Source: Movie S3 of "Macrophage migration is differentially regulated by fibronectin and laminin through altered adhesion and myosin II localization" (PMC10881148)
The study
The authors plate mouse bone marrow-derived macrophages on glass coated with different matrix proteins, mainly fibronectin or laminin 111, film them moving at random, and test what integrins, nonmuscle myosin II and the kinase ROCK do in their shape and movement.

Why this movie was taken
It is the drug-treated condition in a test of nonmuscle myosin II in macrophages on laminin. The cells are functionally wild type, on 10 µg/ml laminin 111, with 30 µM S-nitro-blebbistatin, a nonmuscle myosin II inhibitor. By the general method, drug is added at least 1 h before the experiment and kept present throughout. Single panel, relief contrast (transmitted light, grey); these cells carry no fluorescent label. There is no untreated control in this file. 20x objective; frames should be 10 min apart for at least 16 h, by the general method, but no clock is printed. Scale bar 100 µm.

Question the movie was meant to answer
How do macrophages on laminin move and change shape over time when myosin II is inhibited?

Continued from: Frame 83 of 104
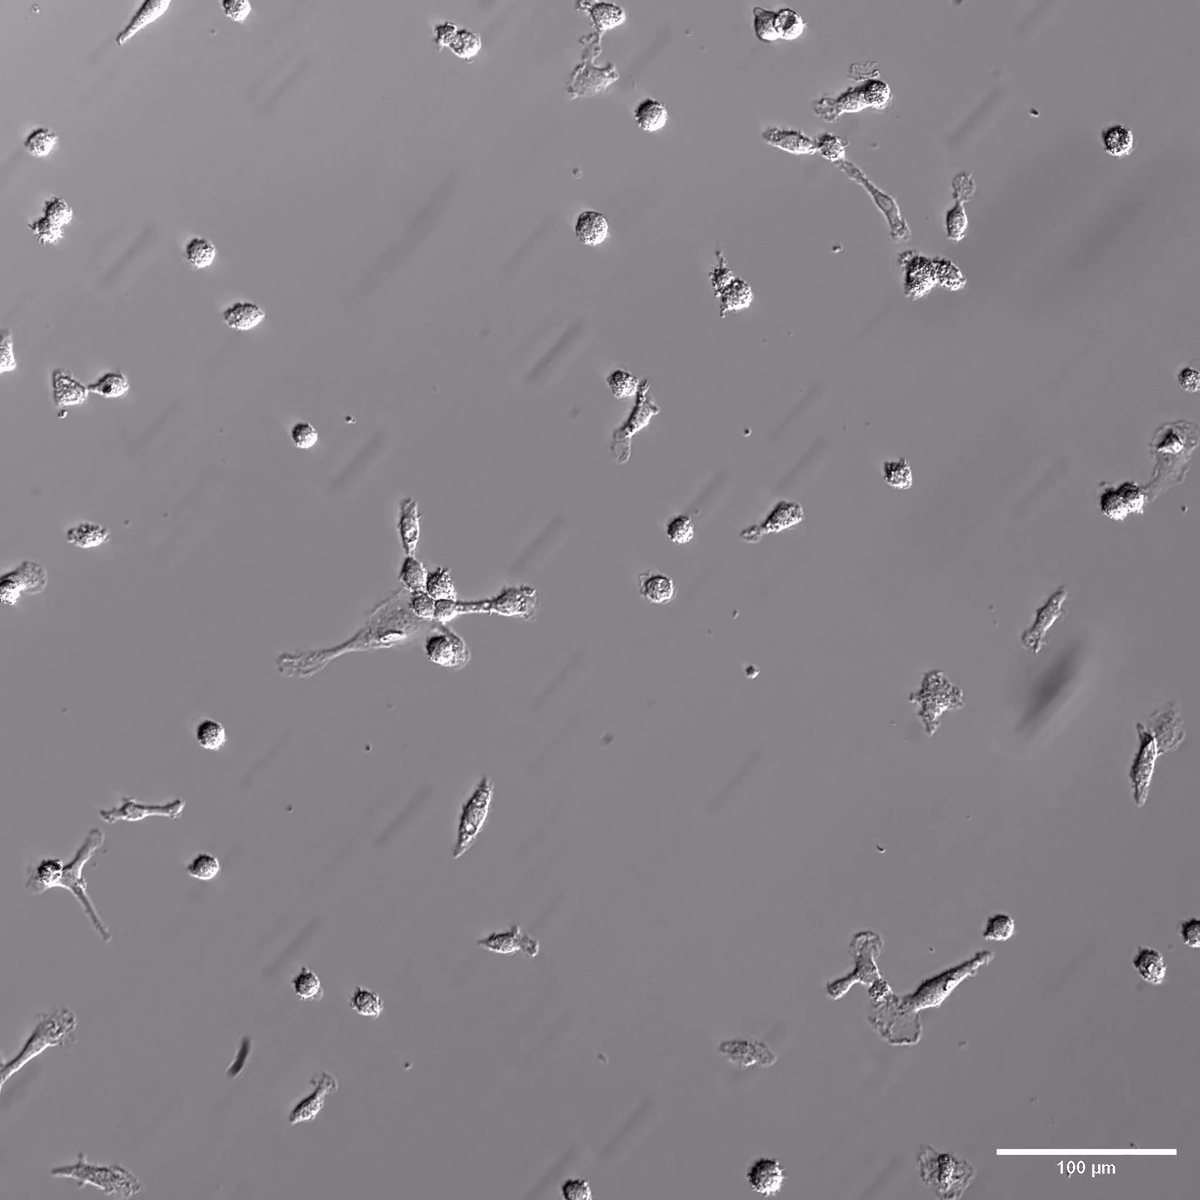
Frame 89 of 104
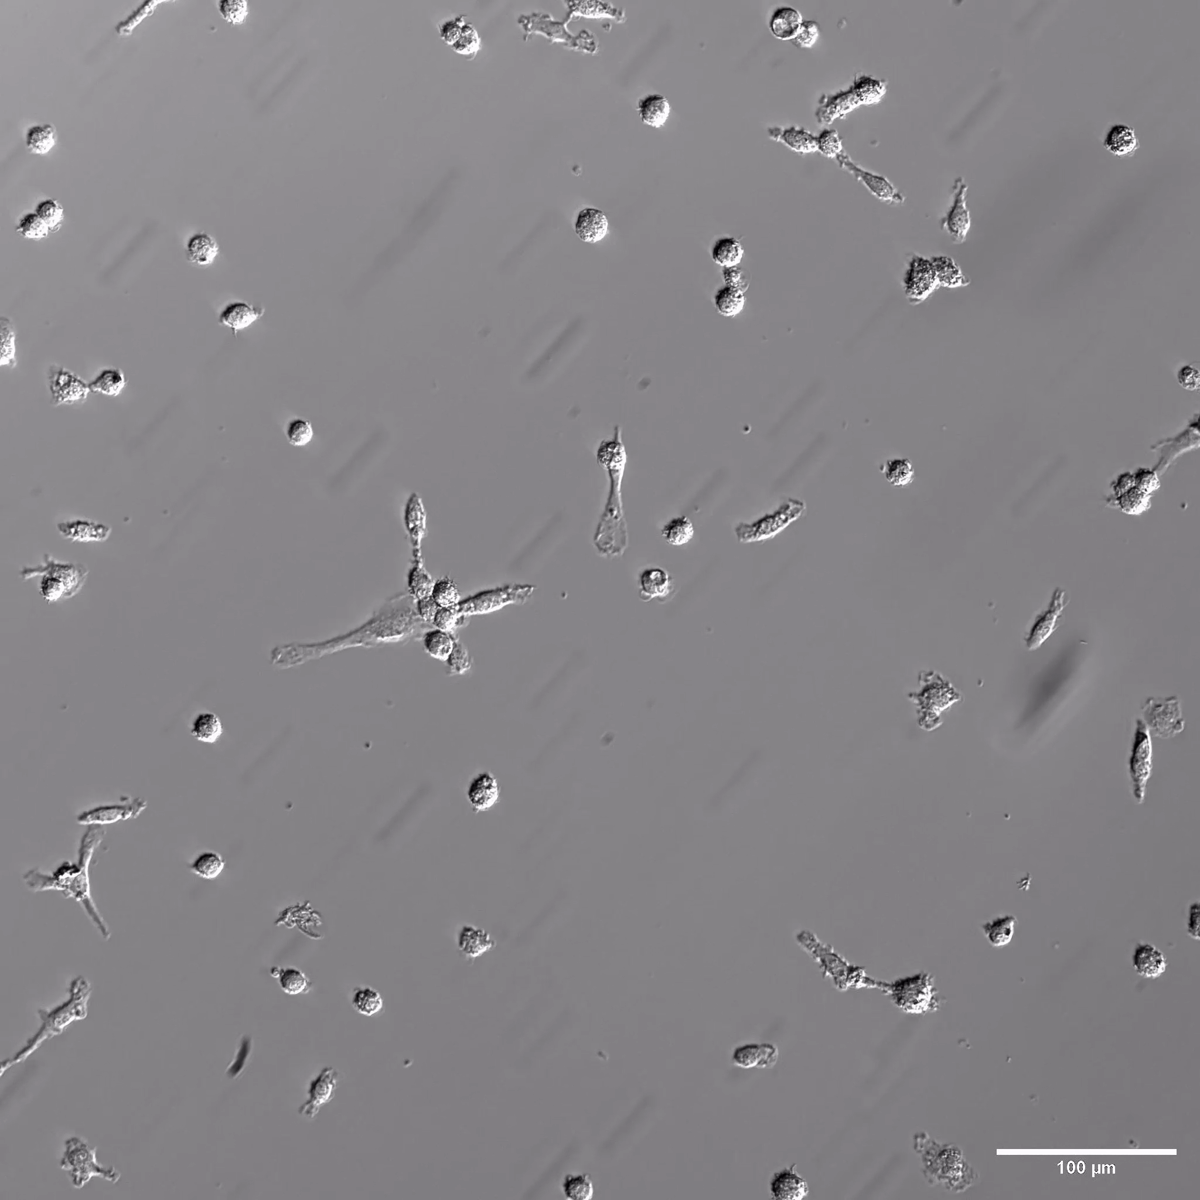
The macrophages keep cycling between stretching and collapse, so tension builds and is released repeatedly with myosin II inhibited. Near the scale bar, the spindle recoils by nearly 50 µm within 10 min and the group becomes compact. Within another 30 min two bodies extend in opposite directions across about 80 µm, joined by a narrow neck, supporting at least two cells; one then rounds. Failed adhesion could give the fast recoil, with residual myosin possible.

A central cell drives its lamella about 50 µm over the hour, roughly 25 µm of it in the last 20 min. The round cell that sat apart at first now clings to its trailing half and has moved about 40 µm with it, so cell–cell adhesion probably tows the neighbour along. At lower left, the cell beside the three-armed group draws in over about 20 min, then re-elongates within the hour.

The spindle below the central cluster holds its shape for most of the hour, then rounds within 10 min. The cluster's lower-left front stalls. Above it, three rounded bodies replace a ruffled pair; division, landing or uncovering of a cell are all possible.

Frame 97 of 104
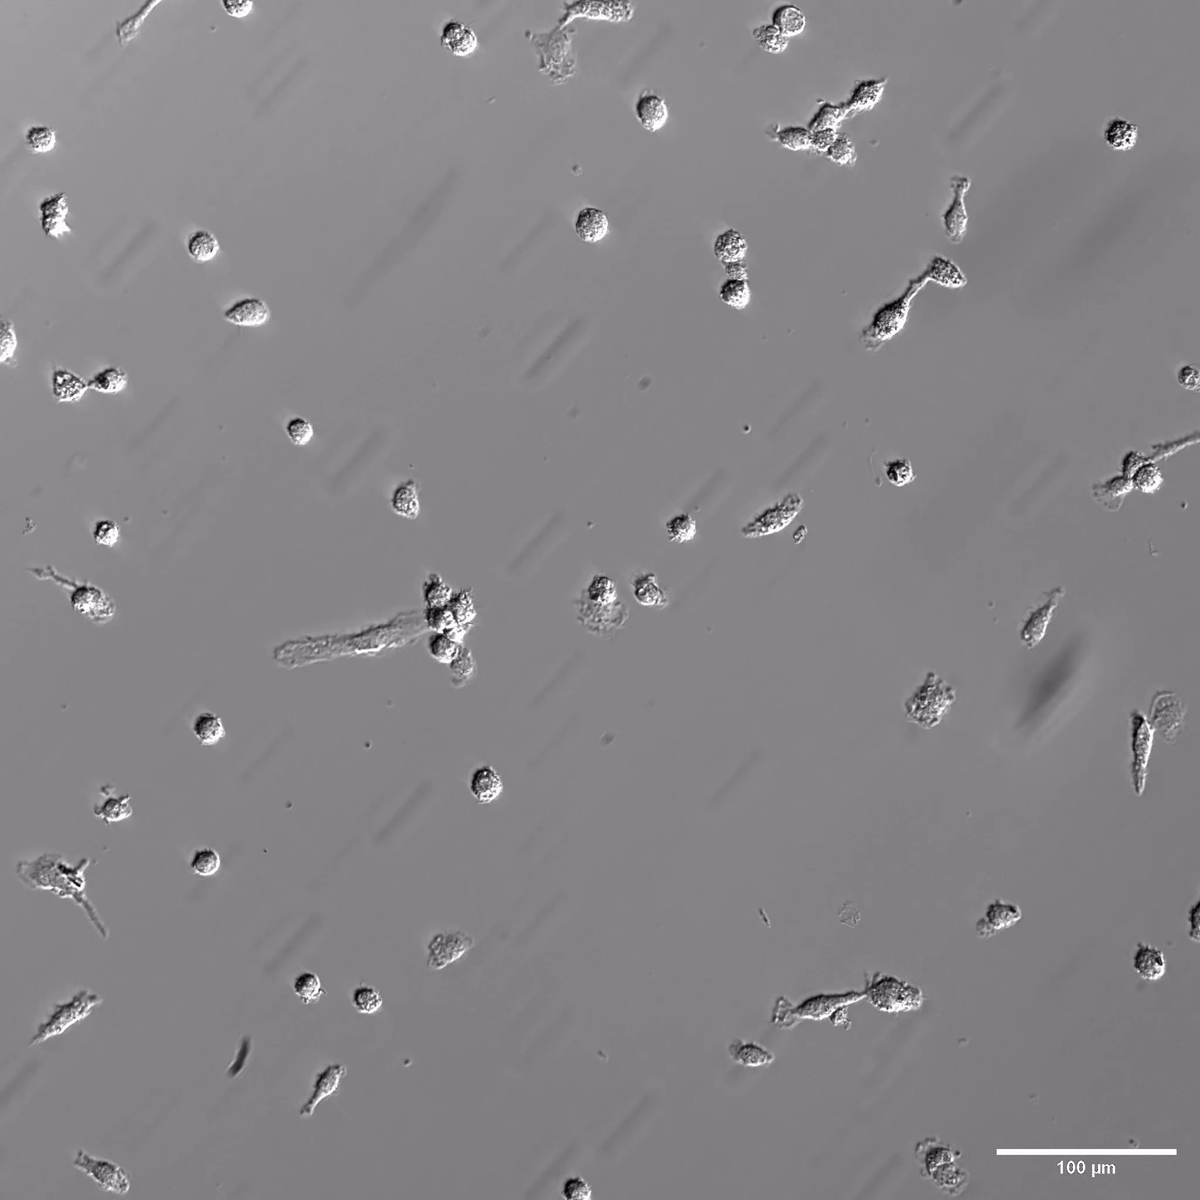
The macrophages still complete delayed crawling steps with myosin II inhibited, and one does so with a neighbour attached. The central cell with the long lamella keeps its tail fixed for the first 10 min, then frees it and draws it in by about 35 µm within the next 10 min. Over 70 min its front gains about 40 µm, while the attached round cell is carried about 75 µm and ends above the fan. The round body was a separate neighbour and the crawling cell has its own thicker body below it, so this is towing by cell–cell adhesion rather than one cell with a lagging body. Late in the interval the crawling cell briefly stretches between a new front and another round neighbour, then collapses into a compact fan within 10 min.

At the central cluster, the upper spindle detaches and rounds, and some 40 min later the right-hand arm recoils by nearly 30 µm within 10 min. Adhesion failure could trigger both, with residual myosin possible. The lower-left front stays stalled as its broad base narrows, so cell mass is probably redistributing along the arm. By contrast, the compact upper-right pair gradually stretches to about 65 µm, so elongation continues alongside collapse.

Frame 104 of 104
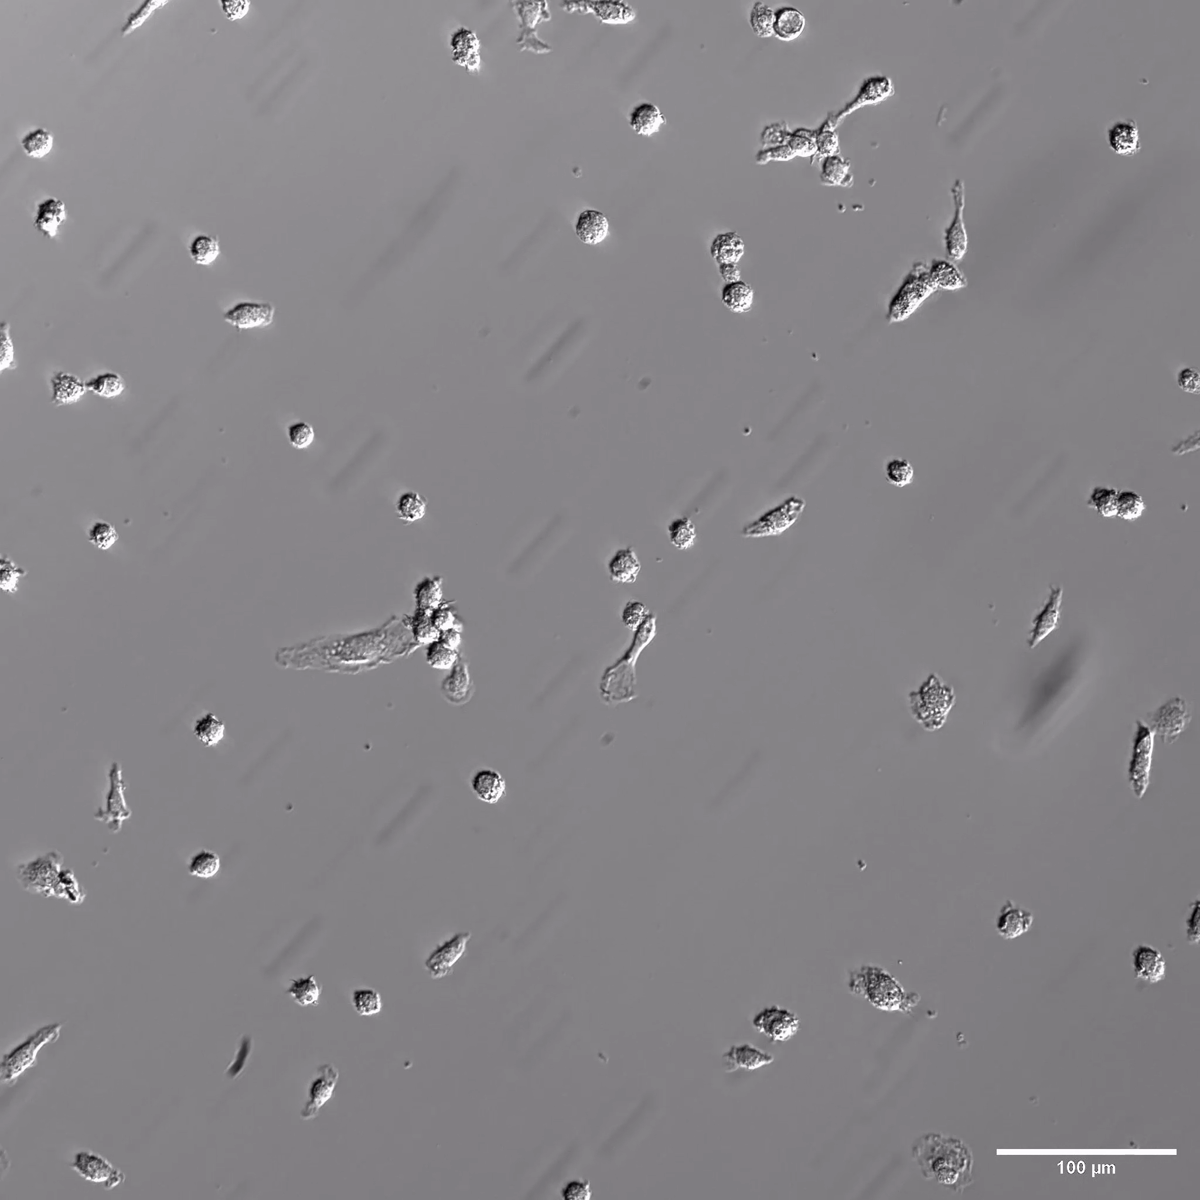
The macrophages that remain spread finish the movie still protruding, parting and recoiling, although about half the cells in view are now round. Near the scale bar, two bodies stretch to about 100 µm with a neighbour close to one end, then separate within 10 min and shorten, confirming that at least two cells shared that outline. Failed contact, followed by elastic recoil or residual myosin pulling, would explain this.

The central compact fan re-elongates into a thin-necked process of about 50 µm with a new lamella, still carrying its round neighbour, so its collapse did not end polarity and the cell–cell attachment holds. At lower left, the three-armed cell draws in its roughly 30 µm tail, while the tailed cell above probably follows its arm to the field edge and rounds. The central cluster's front remains stalled as its base broadens again, supporting redistribution of cell mass along the arm.

Protrusion, turning and rear release therefore remain possible under the drug but are often poorly synchronized; without a control in this file, myosin's contribution cannot be measured here.

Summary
Myosin-inhibited macrophages on laminin keep polymerizing actin at ruffling fronts, while rear release varies from cell to cell. Seven frames in the file are repeats, so its 104 frames span 16.0 h. From 0 to 3 h many cells stretch into spindles of about 100–150 µm or hold several arms; the 205 µm outline at about 2.5 h later resolved into two cells. Tails often stay anchored, then recoil by up to about 60 µm within 10 min (about 3–4 h), probably as adhesions fail under stored tension. Other rears follow smoothly: one tailed cell moved front and tail about 80 µm between about 7.0 and 8.5 h. Fronts also switch ends, arms disappear, and round cells respread. At about 4–5 h one round cell furrows into two bodies, probably a division.

The population drifts toward compact shapes: round cells rise from about 30% in the first hours to about half over the last 4 h, and outlines longer than 50 µm fall from over 40% to under 25%. Residual myosin, membrane tension and adhesion turnover could all supply retraction.

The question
Partly answered. With myosin II inhibited, macrophages on laminin still protrude, polarize, turn and crawl. Many elongate or branch and show delayed, abrupt rear release, but coordinated crawling also occurs. Frames 1–18 show the elongation best; frames 13–18 show a full reversal of front and rear; frames 22–36 show recoil; frames 40–63 show sustained coupled crawling; frames 83–104 show a crawling cell towing a round neighbour.

This movie alone cannot show whether the drug causes the elongation or changes speed. In the paper's untreated laminin movie (Movie S1), spindles, arms and rapid shortening also occur, early outlines are similar in length (median about 45 µm), and round cells likewise rise from about a third to over half. A rough centroid measure gives smaller 10 min steps with drug (about 3.4 falling to 1.7 µm) than without (about 6.6 falling to 4.0 µm). These are single fields, and shape change adds to the steps, so slowing is suggested, not established. Tracking of replicate fields and a measure of how completely myosin was inhibited are needed.

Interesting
1. Round, nearly stationary cells become more common with time, but they do so on untreated laminin too. I am fairly sure of the shift; the comparison argues against the drug being its main cause and points to weak adhesion to laminin, matrix change or proliferation. Shape counts on replicate fields, a viability dye and replating on fresh laminin would separate these.

2. Stretched processes recoil quickly despite the inhibitor, sometimes at 6 µm/min or more, and one cell appears to divide, although blebbistatin normally blocks cytokinesis (PMC4886532). Inhibition may be partial: the C7-nitro compound usually called nitroblebbistatin has a reported IC50 of about 27.5 µM (PMC4886532), close to the 30 µM used, if this is the same compound. I am confident of the recoil, fairly confident of the furrow, unsure of the force. Graded doses, myosin IIA knockout and adhesion or membrane-tension reporters would test it.

3. Round bodies stay gathered in the central cluster from frame 36 to 104 while spread cells extend from it, and from about frame 83 a crawling cell carries a round neighbour to the end of the movie. Cell–cell adhesion, division or attachment to dying cells could explain this. The attachment is clear, but its origin is uncertain. Nuclear labels would trace lineage; death markers and blocking candidate adhesion or engulfment receptors would test the rest.

